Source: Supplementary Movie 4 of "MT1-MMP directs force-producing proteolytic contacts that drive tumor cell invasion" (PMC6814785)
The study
The authors plate invasive human breast cancer cells (MDA-MB-231) on a thin layer of fibrillar type I collagen and study invadopodia, the actin-based, matrix-degrading structures that form where the cell contacts collagen fibres. They examine their organisation, dynamics and mechanics.

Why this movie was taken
It is a laser ablation experiment to probe tension on collagen fibres with associated invadopodia. Left panel: mock-treated cell (MOCK). Right panel: cell treated with GM6001 (40 µM), an inhibitor of matrix metalloproteinases. Green is Tks5-GFP, an invadopodia scaffold protein; magenta is fluorescently labelled type I collagen. A curved invadopodium and its fibre are cut by a brief ultraviolet laser pulse along a short line crossing the arc; the caption says the cut region is shown in red. Spinning-disk confocal; by the methods, about 2 min are filmed before the cut, every 15 s, with 30 s intervals late in the recording. The clock (h:min:s) runs from 00:00:00 to 00:06:30. Scale bar 5 µm.

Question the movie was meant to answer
What happens to the invadopodium and its collagen fibre after a laser cut, and does it differ when metalloproteinases are inhibited?

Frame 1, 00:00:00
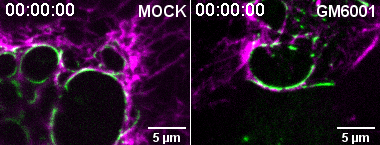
These breast cancer cells build invadopodia along collagen fibres they touch from above. Tks5 is the scaffold: from other work, it binds phosphoinositides in the ventral membrane and helps recruit the N-WASP/Arp2/3 machinery that polymerises branched actin, while the membrane protease MT1-MMP is delivered to the same sites and cleaves collagen. Such a structure could therefore both push a fibre and cut it.

Neither cell has been ablated yet. In the mock cell, Tks5 forms long arcs around several rounded, collagen-poor openings, and around the largest one it lies mostly on the inner face of the collagen, with dense, bundled matrix outside. That layout fits fibres being pushed outward and gathered, though one frame cannot separate pushing from degradation. The GM6001-treated cell still carries a smooth Tks5 arc on a curved fibre, with a straight extension at one end and scattered puncta nearby, so assembled invadopodia are present despite metalloproteinase inhibition. When they formed relative to drug addition is unknown from this frame.

The cut asks what holds the curve. A fibre under tension or elastically bent should recoil or straighten when severed; one remodelled into its curved shape should move little. If proteolysis relaxes fibres, the inhibited cell should probably release more stored stress.

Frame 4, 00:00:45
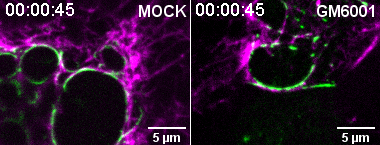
Neither cell has been cut yet, and over these 45 s both invadopodium-fibre assemblies hold nearly steady, giving a baseline against which a recoil would stand out. In the mock cell, Tks5 stays along the inner face of the collagen around the large opening. The free end of its upper arc shifts outward by perhaps a few tenths of a micrometre, which fits slow expansion but is too small to be sure of.

In the GM6001-treated cell, the arc keeps its curvature and its fibre stays alongside, while small breaks and bright patches in Tks5 vary between frames. That could reflect scaffold exchange within a persistent structure, though noise or slight focus changes could do the same.

A stable shape does not mean absence of force: actin pushing outward, probably by branched polymerisation, could be balanced by the fibre's elastic resistance and its anchorage in the surrounding network. A fibre remodelled into a relaxed curve would look equally still, so only the cut can separate these.

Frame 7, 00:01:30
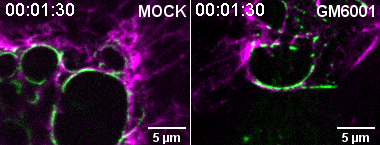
Both invadopodia are still uncut, but the mock cell's large opening is slowly growing, and it grows unevenly. Its rim beside the dense collagen bundle moves outward by about 0.1 to 0.2 µm in these 45 s, adding to a similar shift in the first 45 s, while the far matrix does not move that way. The free end of the upper Tks5 arc advances by only about 0.1 µm, and the stretch of arc facing the smaller openings stays put. A steady push against the bundled matrix fits this, as would local yielding of that matrix by proteolysis; the segment facing the smaller openings may be held by opposing invadopodia.

In the GM6001-treated cell, the arc keeps its position to within about 0.1 µm. The straight Tks5 extension shifts sideways by little more than 0.1 µm along its whole length, too little to say that it pivots, while a short spur at the arc's opposite end fades, probably through local scaffold loss or a small change in focus. The treated assembly is therefore close to static, but slow drift of this kind cannot reveal stored stress; a fast recoil at the cut could.

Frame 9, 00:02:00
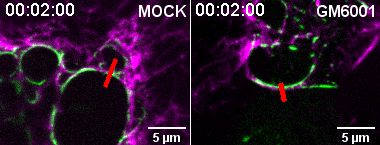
The cut is now placed across both invadopodia, but neither the arcs nor their fibres have visibly recoiled. Tks5 and collagen on either side of each marked line keep the curvature they had 15 to 30 s earlier, so this is the reference shape at the cut. The marker hides the severed site itself, so a small gap there could not be seen.

In the mock cell, the line crosses the strip of matrix shared by the large opening and a smaller neighbour, next to a fork in Tks5 and close to dense collagen. In the GM6001-treated cell, it crosses mid-arc, where the outer side is nearly fibre-poor. Anchorage therefore differs as well as protease activity, and neighbouring fibres could restrain recoil in the mock cell.

The pulse should sever the actin-scaffold structure and fibre together, so any movement will report their combined force balance. The straight extension in the treated cell has shifted by no more than about 0.1 µm in this half minute, leaving a steady baseline.

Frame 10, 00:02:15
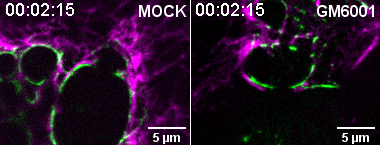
Both invadopodium-fibre assemblies have been severed and have sprung apart within one 15 s interval, far faster than the slow drift before the cut, so they were holding mechanical stress. Continuous arcs now end in stumps about 3 µm apart in the mock cell and about 2.5 µm apart in the GM6001-treated cell. Ablation and bleaching contribute to these gaps, but the surviving Tks5 and collagen also moved.

In the mock cell, the severed strip no longer closes off the small neighbour, so the two openings already form one. The stump away from the dense matrix swings outward by about 0.3 µm near its anchored end and 0.85 µm toward the cut. The rim beside the bundled collagen moves 0.3 to 0.55 µm, probably because it is better anchored. In the treated cell, the half-arcs swing outward by up to about 0.6 µm, away from the cell-occupied inner side. Near both cuts, collagen lies roughly 0.3 to 0.6 µm outside its Tks5, clearly more than before, as if the fibre springs ahead of the scaffold; channels recorded one after another during fast motion could give a similar offset.

Outward recoil fits release of a tensed or bent fibre, perhaps with continued actin pushing. Stress therefore persists with metalloproteinases inhibited. The treated cell does not recoil farther in this interval, but the unknown delay since the pulse and the differing anchorage limit comparison.

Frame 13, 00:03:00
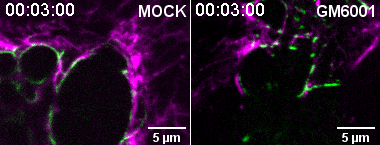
Both severed invadopodia keep opening as their fibres swing outward and straighten, at first about as fast as in the initial recoil and then more slowly. In the GM6001-treated cell, the collagen tip of one half-arc moves about 1.5 µm in the first 15 s, then about 0.7 µm per interval, nearly 3 µm in total; the opposite stump pivots about 1.5 µm, near its junction with the straight extension. In the mock cell, the upper stump advances about 0.6 µm, then 0.2 to 0.3 µm per interval, until it lies along the collagen wall of the former small opening, while the opposite one shortens toward its bundle. This decay fits elastic release slowed by drag and network anchorage, with residual actin pushing possible.

Tks5 also leaves part of the freed arcs. In the treated cell it fades from one half-arc, leaving faint signal at the arc's old position while the collagen swings away. Nearby puncta stay bright, so general bleaching is unlikely; perhaps the scaffold disassembles once the fibre stops resisting, though laser damage could contribute. In the mock cell, Tks5 drops by about a fifth to a third at 00:02:30 on many uncut rims too, so dimming there is not specific to the severed arc.

The largest displacement is now in the treated cell, but its two sides differ by more than the two cells do, so unequal anchorage prevents attributing it to protease inhibition.

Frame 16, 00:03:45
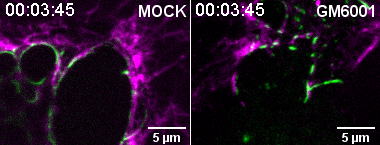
The severed invadopodia are still relaxing, now mostly in the GM6001-treated cell. Its collagen-rich half-arc swings outward by another micrometre or so, in steps of about 0.5, 0.4 and 0.2 µm, and ends nearly straight. That decay fits a bent fibre running out of elastic stress against drag and network anchorage. A faint Tks5 patch near its tip is carried outward with it, so some scaffold remains attached to the fibre.

The opposite stump does not slow down. It turns outward by a similar distance at a steady or slightly rising rate, while the straight extension tilts in the same rotational sense. The two probably behave as one lever pivoting near their junction, driven by network tension or continuing actin push rather than by simple recoil alone. Tks5 stays bright here, which argues against loss of fibre resistance being enough to dismantle the scaffold.

In the mock cell, the upper stump shifts by another 0.2 to 0.3 µm and Tks5 dims near the cut, so recoil there has slowed strongly without stopping. The stump's anchored end shifts too and presses into the neighbouring uncut opening, whose adjoining wall flattens inward by about 0.2 µm. The rim was therefore sharing load with its neighbour, and the cut disturbs that balance beyond the severed fibre.

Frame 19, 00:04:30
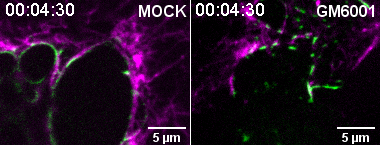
Elastic release is nearly spent in both cells, and the last substantial movement is the GM6001-treated cell's second stump. Its tip swings outward by a further 0.7 µm or so, in steps of about 0.3, 0.2 and 0.2 µm, and ends straight rather than curved. This late slowing favours delayed, drag- or anchorage-limited relaxation over sustained actin pushing. The opposite, collagen-rich half-arc shifts only a few tenths of a micrometre.

My rigid-lever idea does not hold here: the extension tilts toward the stump, so the angle between them closes and their junction must flex. A faint second Tks5 strand appears beside its outer end, near where a small punctum lay before the cut, perhaps from that punctum moving or growing, splitting, or a focus change. Tks5 remains bright on the straightened stump, so the scaffold can outlast the curved, loaded state.

In the mock cell, the severed arc still creeps outward by about 0.2 to 0.3 µm, a pace not far above that of the matrix-side rim before the cut, so slow expansion may be resuming as recoil ends. The neighbouring opening's adjoining wall is pressed in a little further and the opening is no longer round. Tks5 fades along its inner end, by more than elsewhere on its upper rim, so scaffold is being lost at an uncut site as well.

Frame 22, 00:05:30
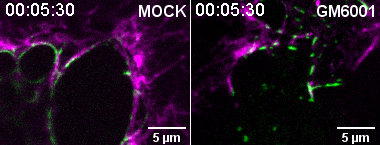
Both severed assemblies are close to a new mechanical resting state. Neither gap closes nor widens appreciably over this minute, and the cut arcs do not regain their curvature. In the GM6001-treated cell, the bright stump stays straight and nearly still, and the collagen-rich half-arc drifts outward by only about 0.2 µm. The stored stress is therefore largely spent, and any remaining actin push is too weak, or too well balanced, to bend the freed fibres again.

The straight extension still moves: its outer end swings back, away from the stump, by about 0.4 µm, reversing its earlier tilt, and still looks forked. Since the stump stays put, this is probably local flexing or network movement, not continued recoil.

Small Tks5 puncta appear where there was almost no signal, two in the fibre-poor area away from the cut and one beside the straight stump. They brighten over the minute while an older punctum close to one of them keeps its intensity, which favours new scaffold clusters over a change in focus, though clusters moving into the plane remain possible. The mock cell's rim creeps outward by at most about 0.15 µm, while Tks5 at the inner end of the neighbouring opening keeps dimming.

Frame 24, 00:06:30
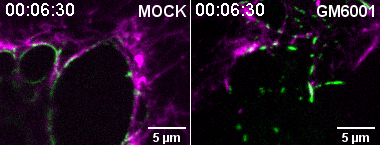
Both severed assemblies stay open about four minutes after the cut, with no repair across either gap, so the fibres have settled into a lasting lower-stress shape. The mock rim still creeps outward by about 0.1 to 0.2 µm in this minute, slow enough to be expansion rather than recoil. In the GM6001-treated cell, the collagen-rich half-arc creeps outward by about 0.4 µm, probably late yielding of its anchorage, and its tip keeps a faint Tks5 patch.

The scaffold is still remodelling. Tks5 brightens by about a third along the straight stump, and the extension becomes a single, straight rod while its link to the stump thins into patches. About five small Tks5 clusters now stand out in the treated cell: two in the fibre-poor area, one beside the stump, and two near the old position of the arc. All brighten during this minute while an older punctum nearby does not, supporting real scaffold clustering over noise. A collagen speck beyond the half-arc jumps about 1 µm, away from the fibre tip and partly inward, not with the recoil, so it is probably a detached fragment.

Stored stress thus does not require ongoing metalloproteinase activity, fitting fibres held bent by invadopodia. One cell per condition cannot establish that inhibition increases recoil.

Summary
Breast cancer cells assemble Tks5-rich invadopodia along the collagen fibres they contact. From other work, Tks5 helps recruit branched-actin machinery [PMC7480108], and Arp2/3-driven actin lets invadopodia push fibres away while MT1-MMP cleavage makes them more compliant [PMC8130409]. Before the cut the treated arc was nearly static, while the mock cell's large opening widened by about 0.4 µm in two minutes on its matrix side. Ablation was marked at 00:02:00. By 00:02:15 both arcs had sprung open, and the mock cell's large opening had merged with its small neighbour. The fibres then swung outward and straightened, fastest in the first 30 s. Mock recoil near the cut was about four-fifths complete by 00:03:45, but slow widening continued and a neighbouring uncut opening was flattened. The GM6001-treated half-arcs kept moving until about 00:04:30, one creeping on to the end. Neither gap closed by 00:06:30. Stiff fibres were therefore probably held bent by actin pushing from inside, balanced by elastic resistance and network anchorage. Scaffold remodelling outlasted the recoil.

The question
The movie partly answers it. After the cut, the ends swing outward and lose curvature in both cells (compare 00:01:30 with 00:02:15 and 00:03:00), so the curved assembly stores stress, and maintaining that stress does not need ongoing metalloproteinase activity. In the first 15 s the mock arc moved at least as far as the treated one (about 0.6 to 0.85 against 0.4 to 0.6 µm near the cut). By 00:03:00 the ranges overlapped (1.6 to 2.1 µm mock; 1.3 and 2.5 µm on the two treated sides), and later the treated sides moved more. One cell per condition, with different cut sites and anchorage, cannot establish an effect of the inhibitor. Nor can displacement at 15 s sampling give force, because drag and stiffness are unknown, or separate actin pushing from tension already in the network; actin itself is not labelled.

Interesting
First, Tks5 fates diverge in the treated cell: it largely leaves the collagen-rich half-arc by 00:03:00, with some left at the arc's old position, but brightens on the opposite stump by 00:06:30. Collagen also lies farther outside Tks5 just after the cut, so fibre and scaffold may separate. Retention may depend on local load or anchorage. The divergence is clear, the cause uncertain because of laser damage. In the mock cell Tks5 falls on uncut rims too. Test with cuts at varied distances, Tks5 photobleaching recovery and an actin reporter.

Second, the treated stump turns late, slowing only by 00:04:30, while the straight extension tilts and then swings back. This suggests a flexible junction and viscoelastic anchorage, or residual actin pushing. I am moderately sure of the motion, not of its source. Test by cutting just after acute Arp2/3 inhibition, with faster imaging; in the study's companion CK-666 movie the arcs fragment, so timing matters.

Third, about five Tks5 puncta brighten in the treated cell from about 00:04:30 to 00:06:30, in the fibre-poor area, beside the stump and near the old arc, while an older punctum stays constant. Scaffold released from the arc might re-cluster on membrane lacking fibres. Confidence is moderate that the clusters are real and low about their source. Test with z-stacks, photoconvertible Tks5 and cuts away from invadopodia.

